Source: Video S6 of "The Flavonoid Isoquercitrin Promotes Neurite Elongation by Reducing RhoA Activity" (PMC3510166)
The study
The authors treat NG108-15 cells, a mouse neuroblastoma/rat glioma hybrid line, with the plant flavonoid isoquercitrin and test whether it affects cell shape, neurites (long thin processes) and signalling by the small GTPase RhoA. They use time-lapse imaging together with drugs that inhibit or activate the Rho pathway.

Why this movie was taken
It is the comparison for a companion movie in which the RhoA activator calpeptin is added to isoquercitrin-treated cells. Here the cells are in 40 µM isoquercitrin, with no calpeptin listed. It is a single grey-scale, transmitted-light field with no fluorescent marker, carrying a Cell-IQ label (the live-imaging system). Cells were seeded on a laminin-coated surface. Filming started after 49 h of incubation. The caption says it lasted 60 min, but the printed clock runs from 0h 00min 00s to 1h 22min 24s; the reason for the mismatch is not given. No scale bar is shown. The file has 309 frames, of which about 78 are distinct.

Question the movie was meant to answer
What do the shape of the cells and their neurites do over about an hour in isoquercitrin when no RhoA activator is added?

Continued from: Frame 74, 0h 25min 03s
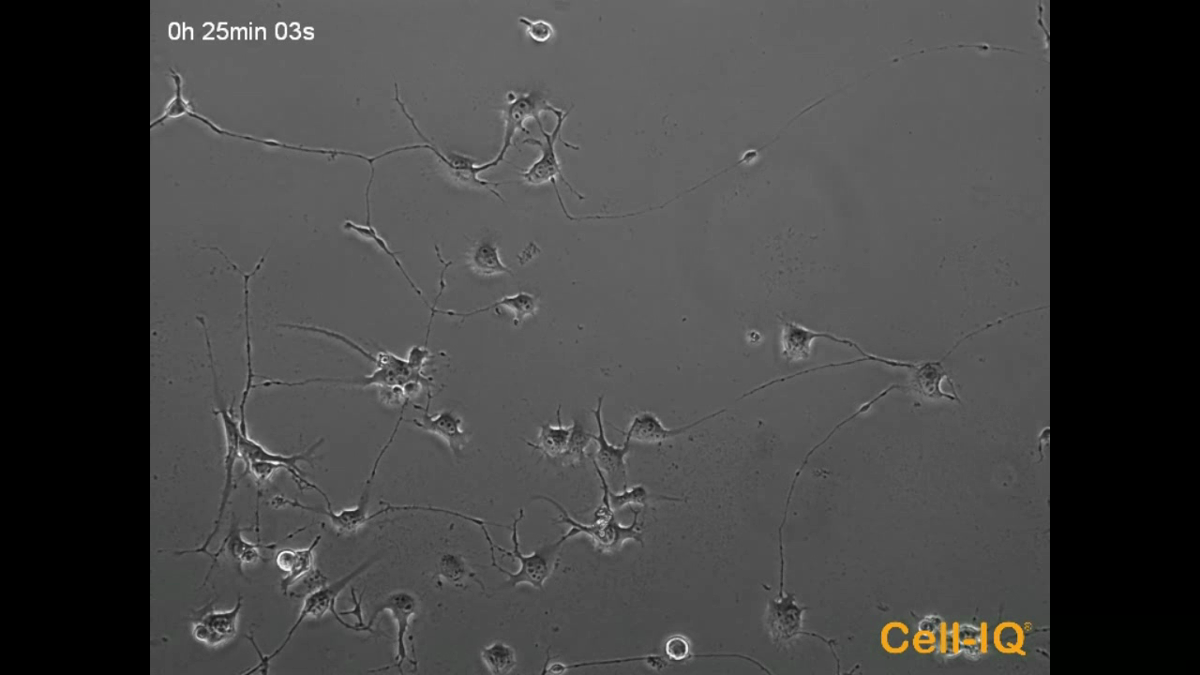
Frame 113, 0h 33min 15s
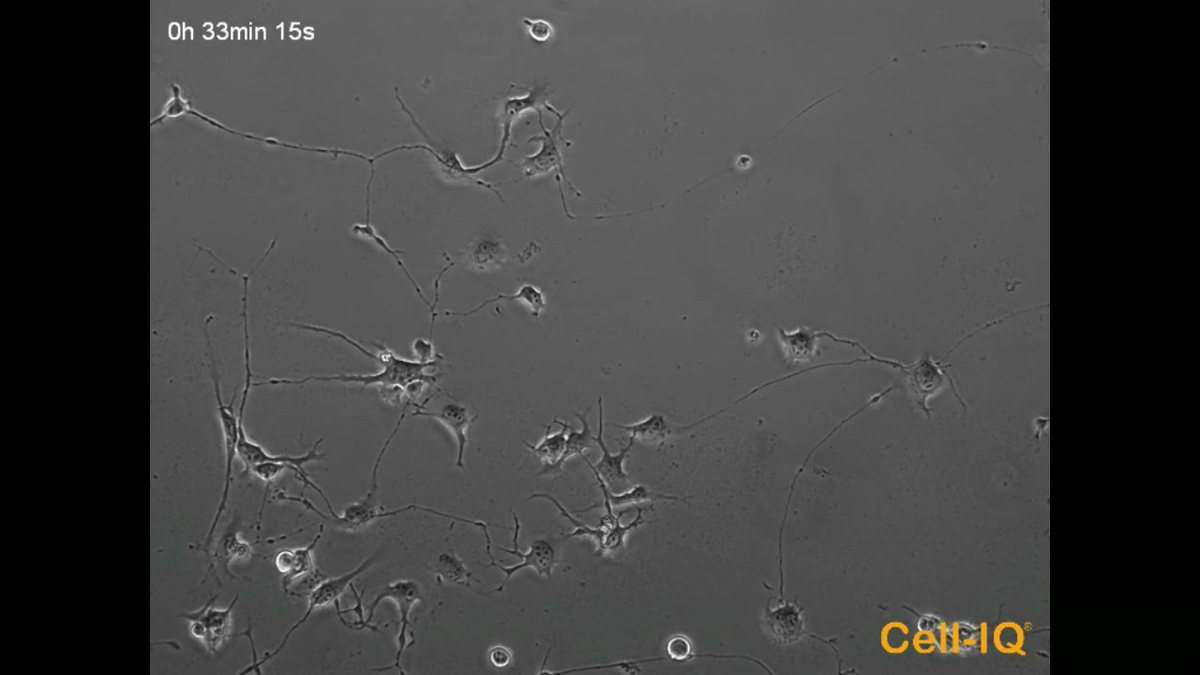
The culture keeps exchanging shapes, with one cell polarising as another rounds up and most long neurites persisting. The cell just below the left cluster is gathering its ragged lower margin into a single tapered process, which lengthens through about 31 min and then thins. It forms partly from existing margin, so actin-driven protrusion combined with side retraction is likelier than growth of a neurite from nothing. The cell's contact with the cluster remains and may help set this axis.

Near the bottom edge, the cell that had flattened out within the first nine minutes draws in progressively and ends again as a small phase-bright sphere. It was already round at the start, so it is probably a weakly attached cell returning to its earlier state rather than one entering mitosis; in other cells, partial loss of adhesion is enough to trigger actomyosin-driven rounding through ROCK (PMC10165398). By contrast, the isolated cell above the cluster loses its spikes and pales, presumably flattening.

The upper-left neurite's thick end shortens only slightly and stays at the crossing process, so that contact seems to hold it for now. The crawling cell has compacted again, yet its link holds.

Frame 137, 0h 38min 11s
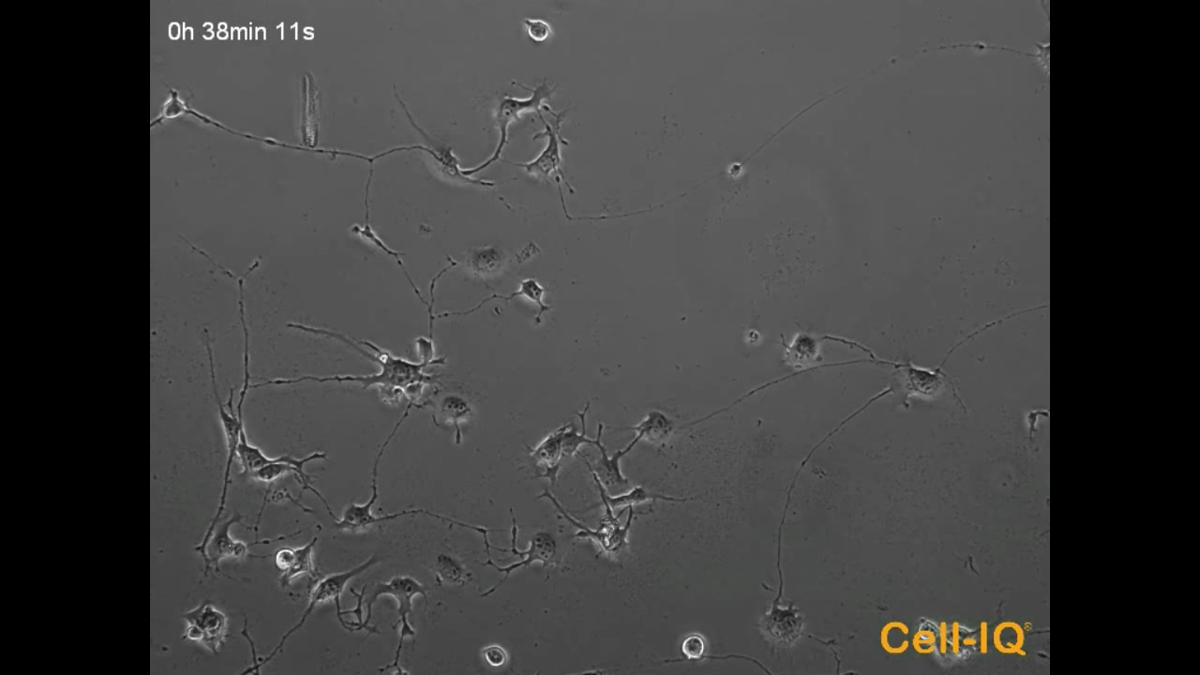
The cells pull in tips and young processes while most older shafts hold, but one older connection fails outright. At the bottom edge, a phase-bright sphere that has been round since the start sits on a neurite between two attachments. The side leading to the cell farther left is whole at about 35 min and parted 98 s later; its far piece draws back out of view, and the sphere moves toward its other, intact side by nearly half its diameter. Such opposite movements fit release of stored tension. The second bottom-edge sphere, the one that rounded recently, stays near its place without respreading.

The cell below the left cluster loses its newly tapered process, which thins, curves and shortens to a stub as the soma rounds, so its polarisation was transient. Weak adhesion, sparse microtubule support or both could explain this. On the forked neurite at left, the right arm draws back to a short beaded stub, mostly in the last 98 s, while the stem stays put and the other arm extends slightly. This fits branch competition, though a nearby upright process also thins and retreats.

The crawling cell puts out short protrusions with its link intact. The spindle beside the upper-left neurite appears in one step without visible growth, so it probably drifted in.

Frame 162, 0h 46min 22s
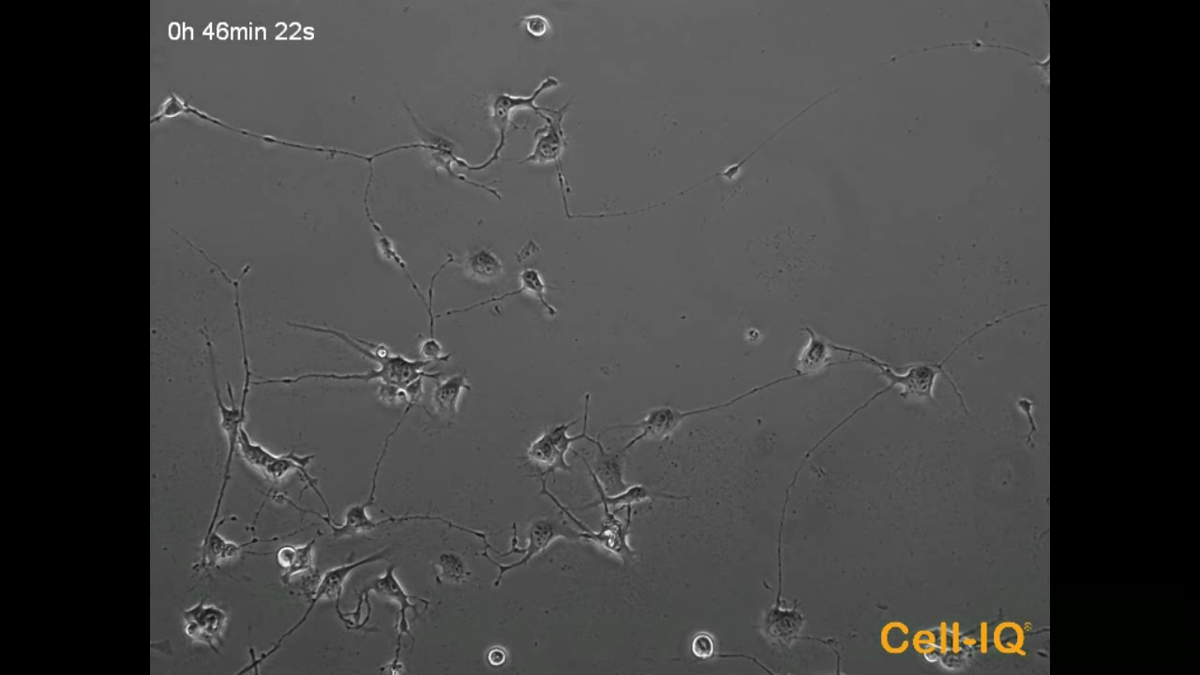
The cells shift bodies and spread margins along a network that mostly stays in place, but the upper-left neurite resumes its withdrawal. Its thick end, held at the crossing process for about 20 minutes, loses its last protruding corner after about 43 min, gathers into a compact swelling and slides down its own shaft toward the left cluster, drawing the crossing process behind it as a straight thread. Failure of the remaining tip adhesion under actomyosin pull is the likely cause. The swelling could be a retraction bulb of gathered cytoplasm or a small soma lodged in the process; the movie cannot separate these.

The left cell of the right-hand pair elongates, puts out a short process and moves toward its partner as the neurite between them shortens. Soma translocation under contraction is likely, with that contact as an anchor, although the soma now also sits on the long process reaching over from the central group.

The cell below the left cluster replaces its stub with a broad, fan-like margin, so losing polarity did not commit it to rounding. In contrast, the small soma atop the cluster rounds up with its neurite still attached. The bottom-edge sphere on the neurite moves a little farther toward its remaining attachment without dividing. The spindle by the upper-left neurite has gone, supporting drifting material rather than an adherent cell.

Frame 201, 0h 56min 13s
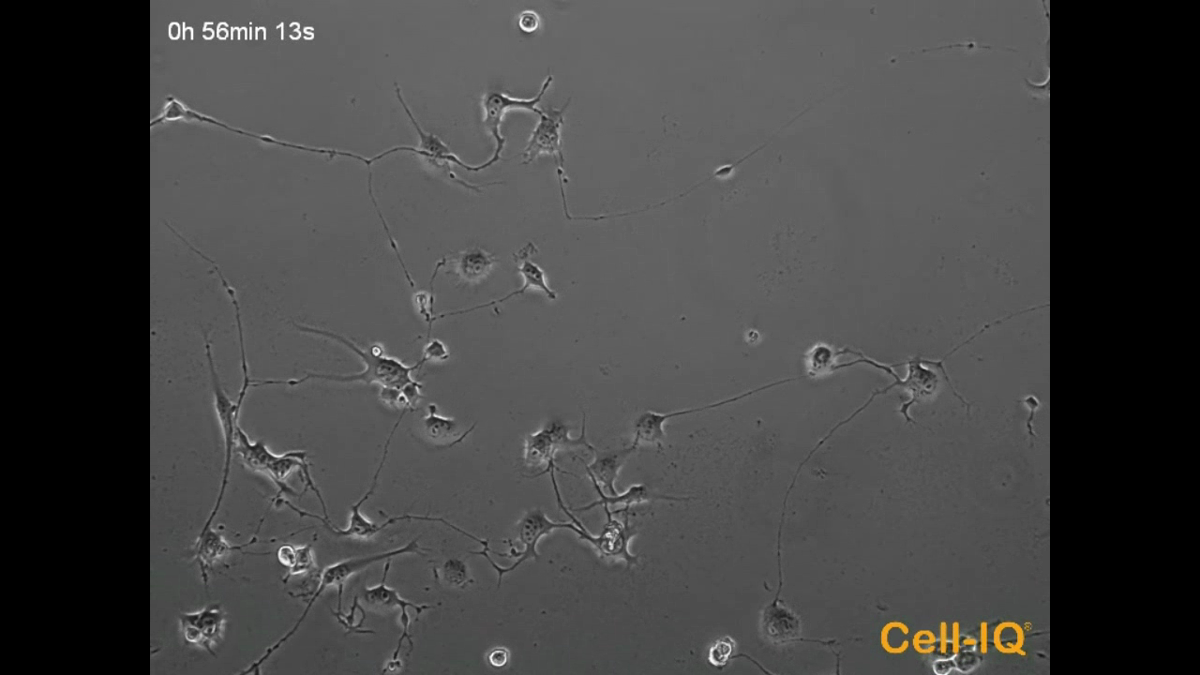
The cells travel along and away from their contacts, so attachments break or stretch while most neurites persist. The cell below the left cluster crawls off over about eight minutes, drawing its contact into a narrowing stalk. In the last 98 s the stalk lets go and shortens to a knob, and the soma fans sideways with one tapered tip. Loss of that adhesion probably freed its protrusive machinery to choose a new axis.

The upper-left neurite is now almost completely withdrawn. The swelling at its end speeds up after about 50 min and reaches the thread junction above the cluster, and the crossing process behind it is stretched to a taper that barely reaches it. A long process that stood nearly still for 20 minutes has thus been taken up in about 13, as expected once anchorage fails; a translocating small soma would look similar.

At the forked left neurite, the right stub disappears while the other arm lengthens. Growth of one branch often accompanies withdrawal of others on the same neuron (PMC3911915), which strengthens the case for branch competition. A lower-left spindle cell steadily extends its process, and the right-hand soma gains a short branched one, so outgrowth continues. Nearby, its partner rounds with its neurites intact. The sphere on the bottom-edge neurite becomes lobed, through blebbing or possibly division.

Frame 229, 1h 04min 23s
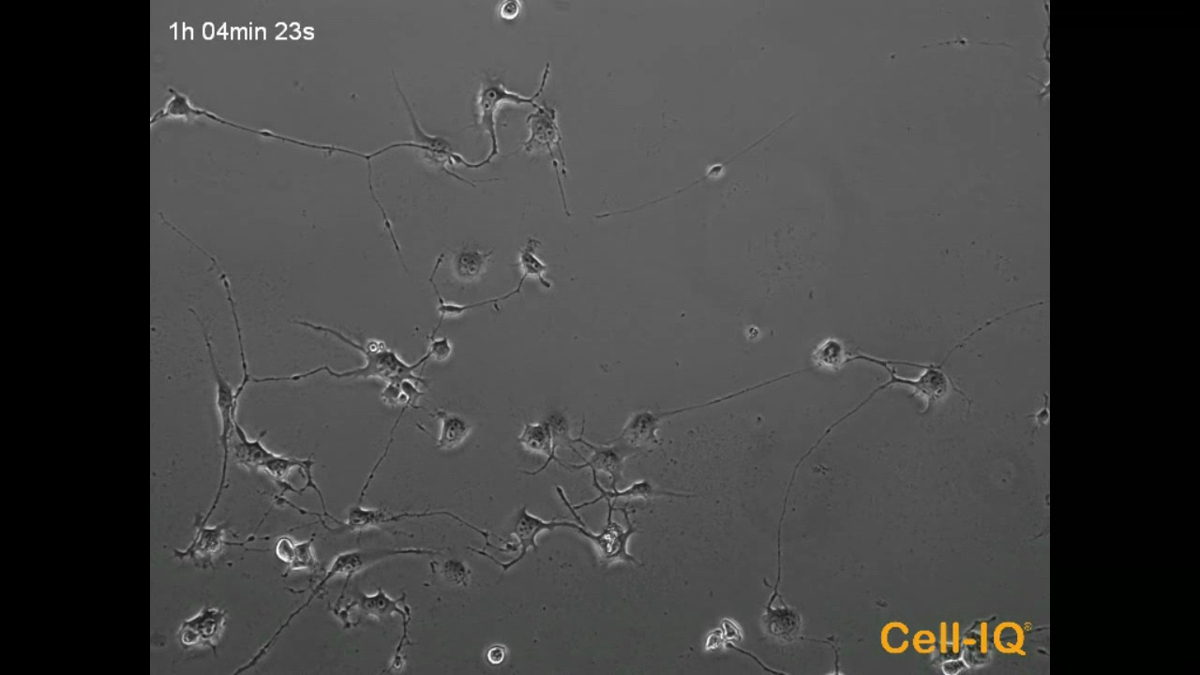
The cells are losing mechanical connections one by one, yet the freed ends recoil only a short way, so most shafts stay anchored to laminin. The swelling at the end of the upper-left neurite parts from the crossing process early on, and that process's end draws back modestly. The swelling then moves onto the thread junction and stretches along the link to the crawling cell, so the whole upper-left neurite has been taken up; whether it carried a small soma stays open.

Two more links open at about 1h 02min. In the central group, a process still rooted in the lumpy cell now ends in a blunt tip short of its upper neighbour. The very long upper-right process parts beside its bend: that stretch thins and then disappears into the background, leaving a small swelling on the far stump. Neither stump recoils far. Failed adhesion under actomyosin tension is the probable cause, although a thread too thin to see could remain.

Contraction remains local: the right-hand soma rounds and withdraws its new process, and the cell below the left cluster loses its tapered tip. Meanwhile, the lower-left spindle cell keeps extending. The cell on the bottom-edge neurite forms broader, sheet-like lobes without clearly dividing.

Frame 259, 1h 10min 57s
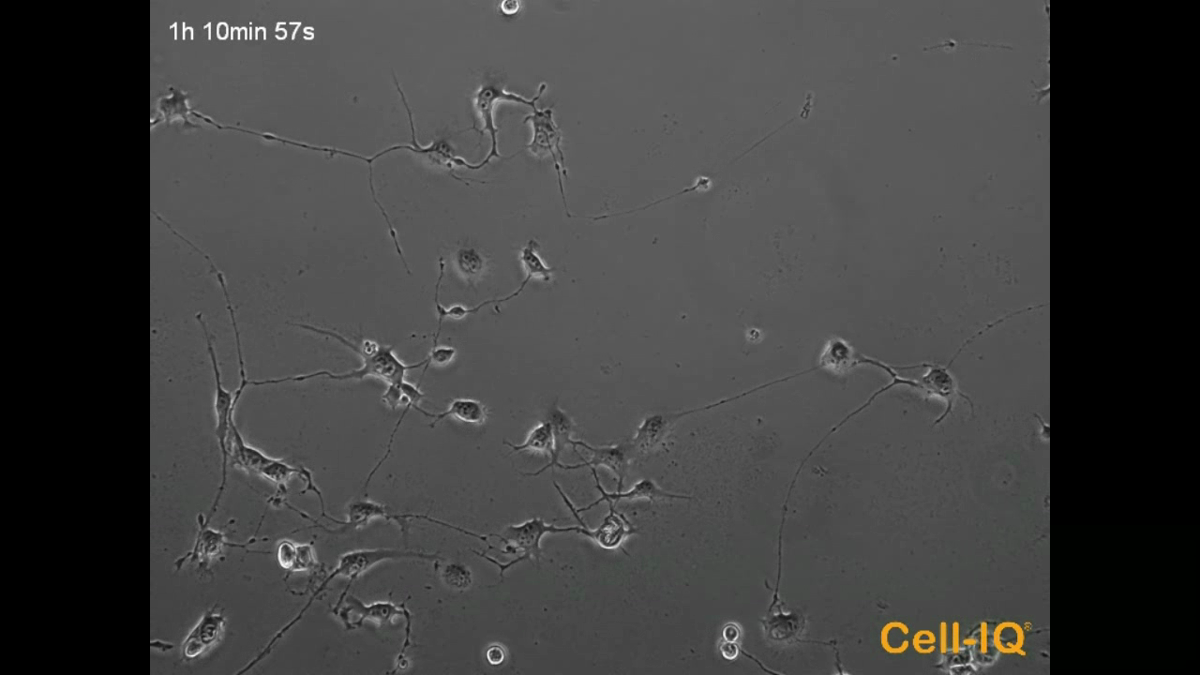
The cells show a likely division and a reversal of polarity. The phase-bright cell on the bottom-edge neurite exchanges its sheet-like lobes for two small, nearly equal spheres, separate by about 1h 07min and still touching. It has been round since the film began, then blebbed and became lobed, so cytokinesis is the best explanation, though without visible chromosomes fragmentation remains possible. The time it rounded up is unknown.

The cell that crawled off from the left cluster first loses its fan and rounds. By about 1h 09min it has elongated, with a process reaching back to the cluster. Its earlier detachment was thus reversible, probably through new protrusion meeting the old contact or a surviving thread.

The lumpy lower-central cell draws its spiky margin into a rounder, brighter soma but keeps its main processes, so its cortex contracts without neurite collapse.

At upper right, the gap beside the bend stays open and the far stump stays almost where it was, so a break held by adhesion remains the best reading. The bead keeps sliding toward the bend, but it was already doing so long before the gap opened, so its movement says nothing about the break. The speckled "tip" on the far end appears in one step, probably drifted material rather than a growth cone.

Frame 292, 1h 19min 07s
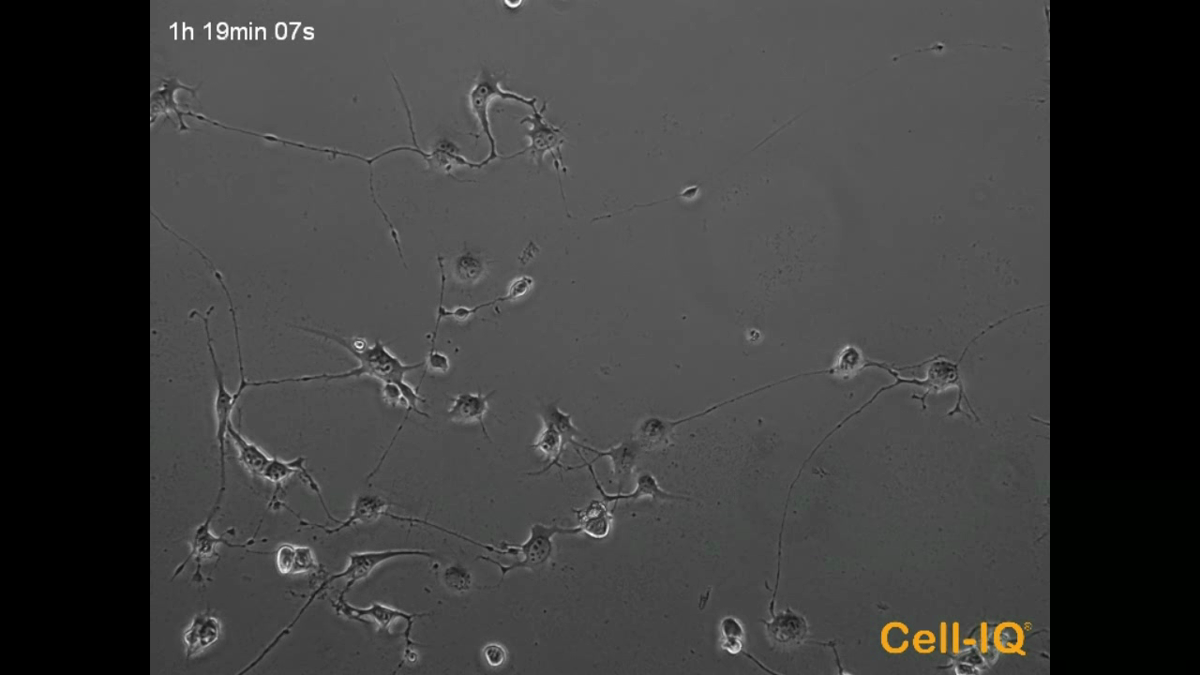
The cells draw in weakly held processes and move along the firmly anchored ones, while most older shafts persist. The lumpy lower-central cell shows both: its blunt upper-left process, disconnected earlier, shortens stepwise and is gone by about 1h 17min. Its soma meanwhile closes on the flat neighbour as their link shortens, probably because actomyosin tension acts against a contact that still holds.

The cell that reached back to the left cluster loses that process by 1h 14min, then flattens with radial spikes, so the reconnection was brief and polarity is lost without collapse. The crawling cell, at the far end of the link from the thread junction, releases its broad end, swings round and compacts along that link, probably cortical contraction against the one contact that holds.

Outgrowth continues: the right-hand soma flattens and extends two branched processes as its partner approaches. In the bottom-edge pair, one sphere darkens and enlarges, consistent with a daughter respreading. The upper-right bead slides farther toward the bend, while its speckled tip has gone, confirming drift.

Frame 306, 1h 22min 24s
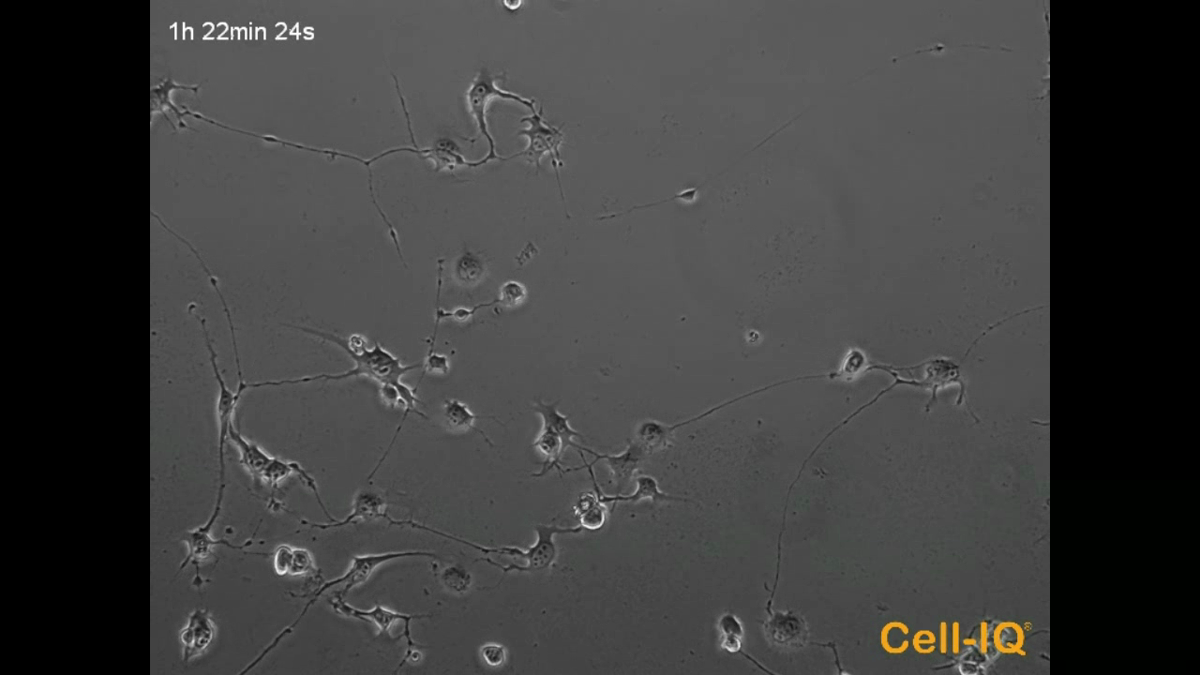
The cells end the film as they have behaved throughout: somata contract and shift locally, while most older neurites hold. The cell that left the cluster draws in its radial spikes and becomes smaller and rounder as it moves back toward the cluster, leaving thin threads on its far side, probably retraction fibres still stuck to laminin. The crawling cell rounds into a phase-bright sphere with its link intact, so cortical contraction again does not require losing the neurite.

The right-hand soma pulls its margin in and its two new branched processes thin and simplify, showing that this outgrowth was unstable. Its partner elongates. The upper-right bead becomes darker and triangular, probably flattening, and a faint thread still continues beyond it. The gap beside the bend is still open, so this process ends the film in two pieces as far as the contrast can show, with both stumps anchored.

Over 82 minutes in isoquercitrin, without added RhoA activator, these cells show reversible contraction and selective loss of weak processes, but no synchronized neurite collapse. That fits restrained Rho activity but does not measure it, and without untreated cells it cannot be credited to isoquercitrin.

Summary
NG108-15 neurites last when laminin adhesion and microtubules withstand actomyosin pull, which active RhoA normally strengthens. Most older shafts held while somata and weak ends kept changing. By 0h 08min 42s some somata had contracted, and several spread again by 0h 25min. The upper-left neurite retracted in steps: slightly at 0h 12min, sharply at about 0h 22min, then, after some 20 minutes held at a crossing process, its end slid down the shaft and reached the thread junction by 0h 58min. A bottom-edge neurite parted at about 0h 36min. At 0h 56min a cell had crawled off the left cluster, breaking its contact, and by 1h 03min the very long upper-right process had a gap beside its bend that stayed open to the end. By 1h 22min the lumpy central cell was rounded with most processes gone, yet one arm of a left-hand neurite had lengthened, and the lower-left spindle's process had regrown after shortening.

Two spheres near the bottom edge behave differently. One, round from the start and sitting on a neurite, became lobed and then formed a doublet, probably by division. The other flattened early, rounded again by about 0h 33min and stayed round.

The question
Over about an hour, cells changed shape continuously but did not collapse together. Traced neurite length outside the somata fluctuated and ended within about a tenth of its starting value. The same tracing in the companion calpeptin movie fell by more than half within about 30 min, as most somata rounded. Short or newly formed processes were often lost here, several somata rounded, and some older connections failed, including one long neurite withdrawn completely. Spreading at 0h 25min 03s shows that rounding can reverse. The movie answers the descriptive question clearly for this one field and serves as a useful comparison for calpeptin. It cannot show what isoquercitrin does: without untreated cells or a RhoA readout, the stability cannot be assigned to isoquercitrin or to low Rho activity.

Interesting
1. The left cell of the right-hand pair moves toward its partner as the neurite between them shortens, and the somata end about a third closer (0h 25min to 1h 22min). This could be soma translocation, with the contact as anchor. I am sure of the movement, less of the mechanism. Cutting the neurite by laser, or adding blebbistatin, would test whether myosin tension pulls the soma.

2. The forked left neurite loses one arm, which had itself grown until about 0h 30min, as the other lengthens well beyond its starting position. Such paired growth and withdrawal is known from other neurons, and models attribute it to competition for tubulin (PMC3911915); I am moderately confident that the two are linked here. Imaging tagged microtubules while ablating one arm would test it.

3. The upper-right bead moves slightly outward for about ten minutes, then well back toward the soma by 1h 22min. It could be a bidirectionally transported packet, a tension-driven swelling or a small cell body. The movement is clear, the identity uncertain. Its return began long before the gap opened beside the bend, so that break did not start it. Nuclear, mitochondrial and tubulin labels, with dynein or kinesin inhibition, would separate these.

